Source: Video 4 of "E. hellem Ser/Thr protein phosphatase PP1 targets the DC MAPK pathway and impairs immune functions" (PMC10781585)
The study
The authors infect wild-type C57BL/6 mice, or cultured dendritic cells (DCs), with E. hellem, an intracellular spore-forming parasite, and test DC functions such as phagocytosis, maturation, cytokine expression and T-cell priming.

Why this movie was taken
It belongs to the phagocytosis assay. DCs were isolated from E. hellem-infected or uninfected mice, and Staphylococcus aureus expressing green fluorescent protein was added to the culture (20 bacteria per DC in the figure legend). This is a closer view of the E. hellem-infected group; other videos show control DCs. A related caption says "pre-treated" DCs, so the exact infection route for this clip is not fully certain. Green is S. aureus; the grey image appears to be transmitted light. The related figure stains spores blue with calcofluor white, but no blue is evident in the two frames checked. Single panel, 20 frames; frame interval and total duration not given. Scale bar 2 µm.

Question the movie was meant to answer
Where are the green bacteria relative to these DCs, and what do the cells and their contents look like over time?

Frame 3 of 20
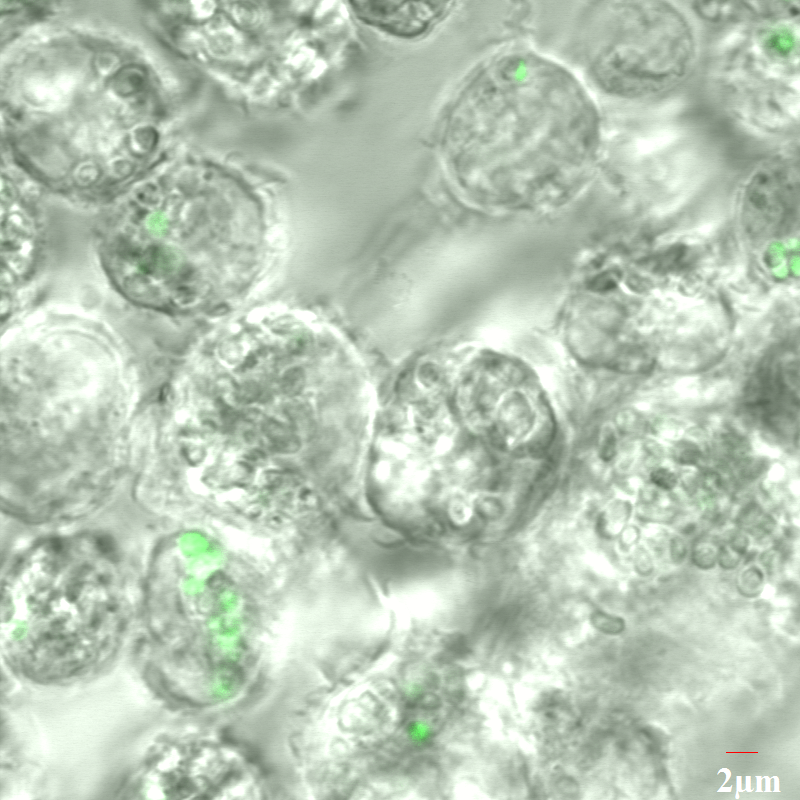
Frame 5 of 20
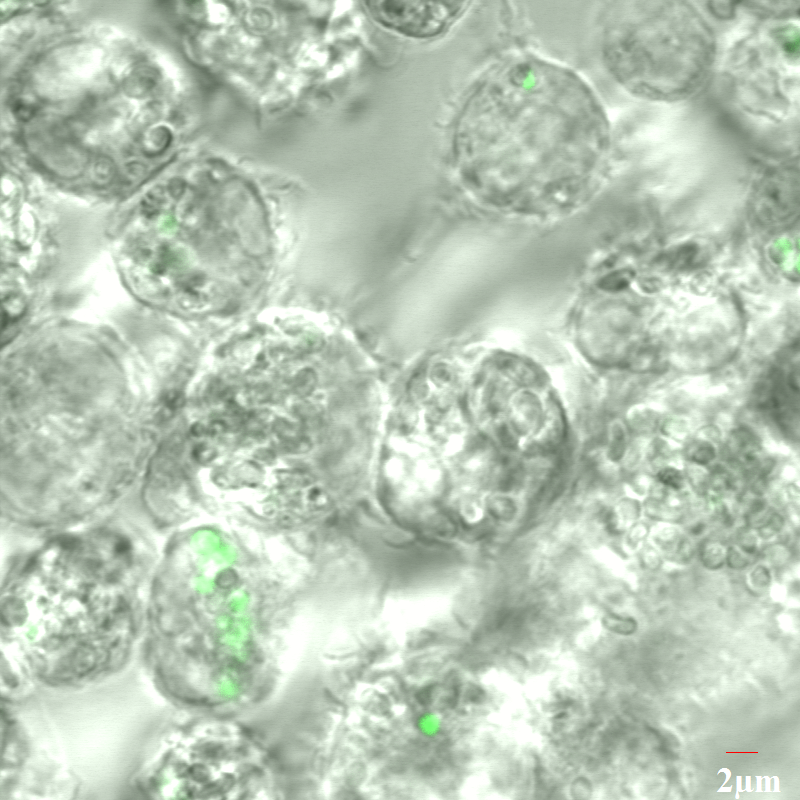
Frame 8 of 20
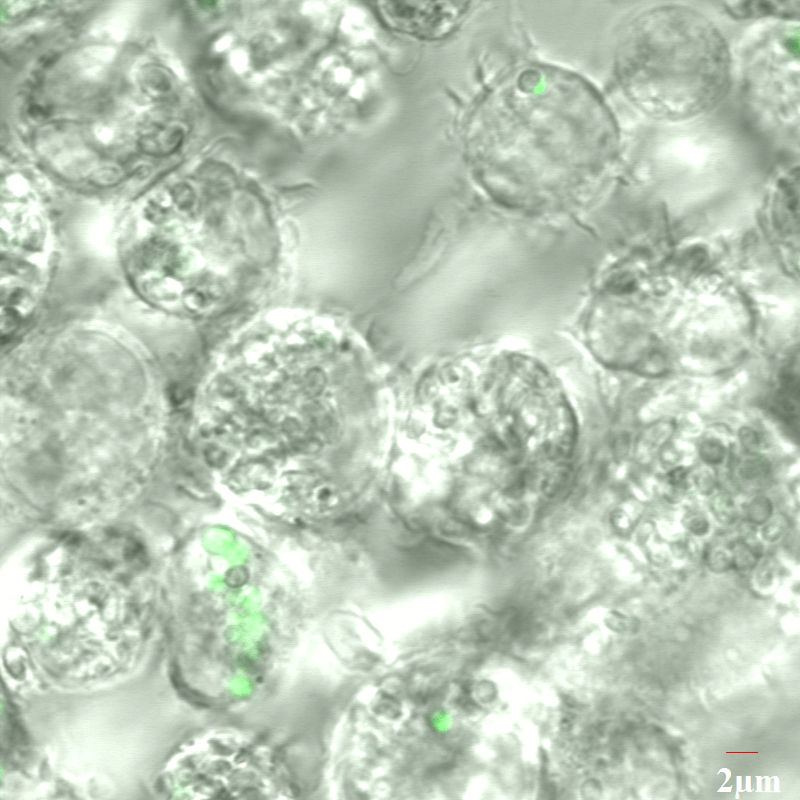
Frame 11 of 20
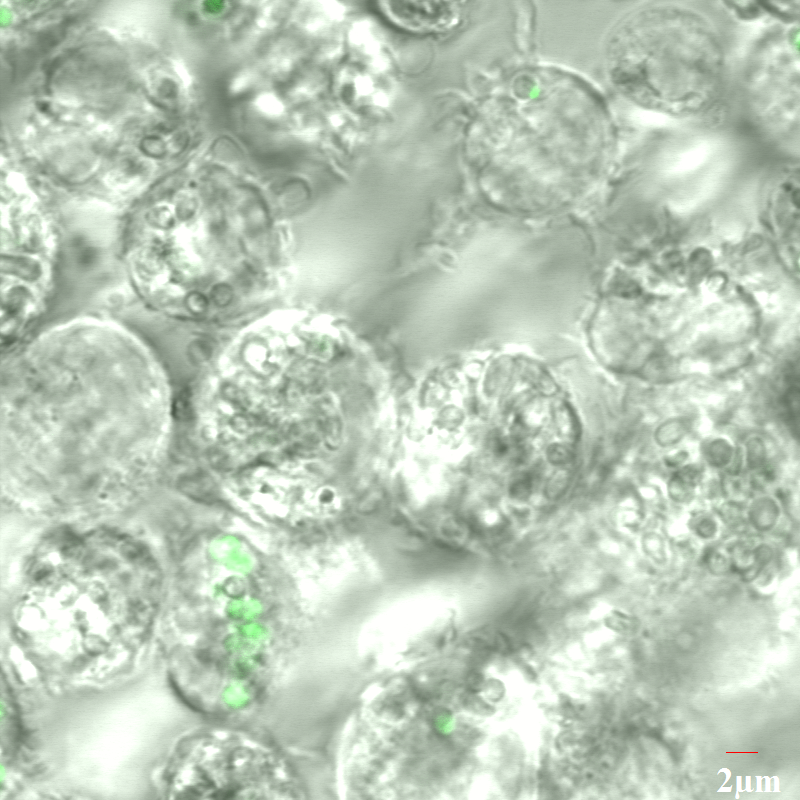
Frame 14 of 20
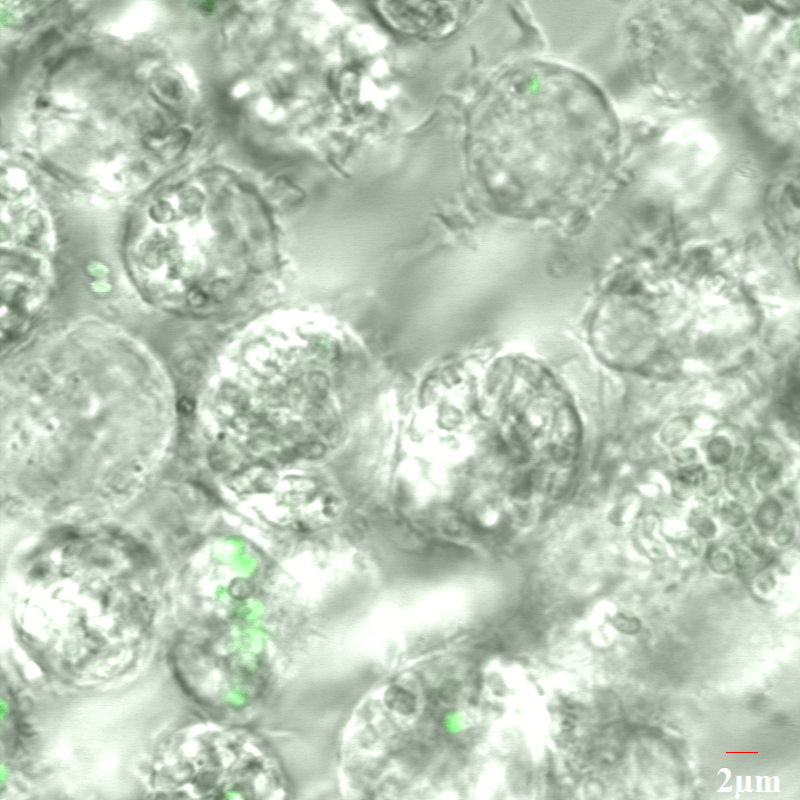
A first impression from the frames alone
One faint diffuse GFP patch persists to the end while a brighter diffuse pair next door disappears. Seen: a weak patch without a coccus outline shows in the granular DC from about frame 3 and is still there in frame 20, in roughly the same part of the cell. The initially brighter pair in the neighbouring DC fades unevenly, the upper patch first, and is essentially gone by frames 10-11. It does not return in frames 18-20, although the cell's granular side darkens again. Both cells were imaged in the same frames. Inference: uniform bleaching alone should not remove the brighter signal and spare the weaker one. Either the two deposits lie at different depths, or the pair lost GFP locally through acid, oxidants or digestion. The persistent patch is an internal comparison the notes did not use, and note 4 treated the faint patches in granular DCs as almost vanished.

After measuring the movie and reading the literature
Uneven green fading: focus shift likely, not proven
In one movie a faint green spot in a dendritic cell outlasts three brighter green deposits in its neighbour, but the sample was shifting, glare hid part of the signal and there are no depth images, so this does not show bacteria being destroyed in one cell and spared in the other.

First, what cannot be tested: there is no z-stack, no stable second dye, no lysosome marker and no bacteria-free movie. The cause of the fading is therefore not settled, and one test that could be run went against my preferred reading.

What is seen is a contrast in one pair of cells. The overlay behaves as grey plus a constant plus GFP and clips near white. With clipped pixels removed, one compact spot in the granular cell rises about threefold over frames 1-4 and then holds near 13-17 units to the end. In the neighbour, three of three deposits decline. The coccus-sized upper one falls from 45 to 1.5 by frame 10, and a small lower-left one from 21 to 2.3. The lower-right disc is not gone by frames 10-11: it is at half strength behind transmitted-light glare and reaches about 15% by frame 20.

Uniform bleaching alone cannot explain this. Nor can it explain why, in frames 2-4, 5 of 19 deposits brightened, against 4 of 95 in the three other movies. The main movie also shifts by up to 9 pixels per frame early on, where the others stay below 2. The sample was evidently settling, probably in depth too, and the upper deposit narrows as it dims. A moving plane of section is thus the likeliest cause, at about 55%, with glare adding to the apparent loss.

Three results speak against it. The brightening ends by frame 4, whereas the upper deposit's main fall is in frames 4-9, when 0 of 9 linked deposits rise and 11 links are lost. Change in transmitted texture does not predict GFP loss across spots (all p above 0.6, n = 8-19), so it cannot be used as evidence for defocus. And after gross drift stops, the disc loses about 70% while the patch loses about 15%. Local destruction or leakage of GFP in at least one deposit stays possible, at about 30%. Autofluorescence of the lone patch would void the comparison.

Nothing ties the fading to the parasite: some spots also fade strongly in uninfected-control movies. The source paper uses these clips for uptake; Fig 2A is the only figure showing the assay, and the figures and supplements opened contain no GFP time course. The nearest opened paper, PMC9900177, already shows oxidant-dependent quenching of S. aureus GFP in neutrophils against a stable dye. Only the setting would be new, in one cell pair and unproven. The first reader was right to reject bleaching alone and to offer depth or local loss; the movie cannot choose between them, though it leans to depth.

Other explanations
1. Local GFP loss (oxidants, acid, digestion, leakage): about 30% as a substantial contributor to at least one of the three deposits. For: 3 of 3 deposits in this cell decline while 1 of 1 patch next door holds; the disc declines smoothly after gross drift stops, with a rounded body still near its site. Against: three different time courses in one cell, no z-stack or stable reference dye, upper deposit narrows.
2. Uniform bleaching alone (under 3%): patch amplitude 16.7 to 13.5 over f4-f20 while the upper goes 54 to near zero. Some bleaching is likely: median late/early ratio 0.60-0.91 at the quartiles to medians of full-length spots in other movies; medians 0.63, 0.67 and 0.91 as printed at the median positions are only approximate because of linking errors.
3. Patch is host or spore autofluorescence (about 20%, compatible with any of the above; it would void the comparison). For: weak, inside a faint haze. Against: compact, and the haze halves (2.0 to 1.0) while the patch does not. No bacteria-free movie.
4. Clipping alone (about 5%): hides much of the disc at f8-f14 but cannot explain its low value at f20 or the upper fall at f2-f7, when at least 90% of pixels were readable.

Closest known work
Nearest: PMC9900177 (opened, passages): S. aureus GFP is quenched in neutrophil phagosomes in an oxidant-dependent way, with a stable second dye as reference. Same: GFP S. aureus losing signal in phagocytes. Differs: neutrophils, no microsporidia, two dyes.
PMC8545105 (opened, passages): extinction of fluorescence timed for individual bacteria, S. aureus included, in Dictyostelium. Same: per-bacterium fluorescence loss. Differs: amoeba, 30-s frames, at least 30 events per experiment.
PMC10781585 (source, opened): uptake only.
PMC4874360 (not opened, abstract): CLIC1 and DC phagosome acidification.
PMC13330375 (not opened, abstract opening): live neutrophil-microsporidian interactions.
Left as new: only the setting (DCs from the E. hellem group), in one cell pair and unproven. Five searches found no paper on GFP S. aureus fading in such DCs.

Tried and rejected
Transmitted-texture correlation as a stand-in for defocus: used in my first draft, then tested on all linked spots and rejected (no relation). 'Same early frames' for rises and the main fall: rejected, they are mostly successive. Maps without a clipping mask: saturated areas mimic loss. First drift script failed, rerun. Gaussian fits to the flat-topped disc are poorly constrained; registered disc means used. Fixed-radius linking from frame 1 in the main movie gave false losses because of early shifts; velocity-predicted links still lose 11 spots in f4-f10, and lost links are not counted as fading. Control-movie ratios mix extracellular and engulfed bacteria.

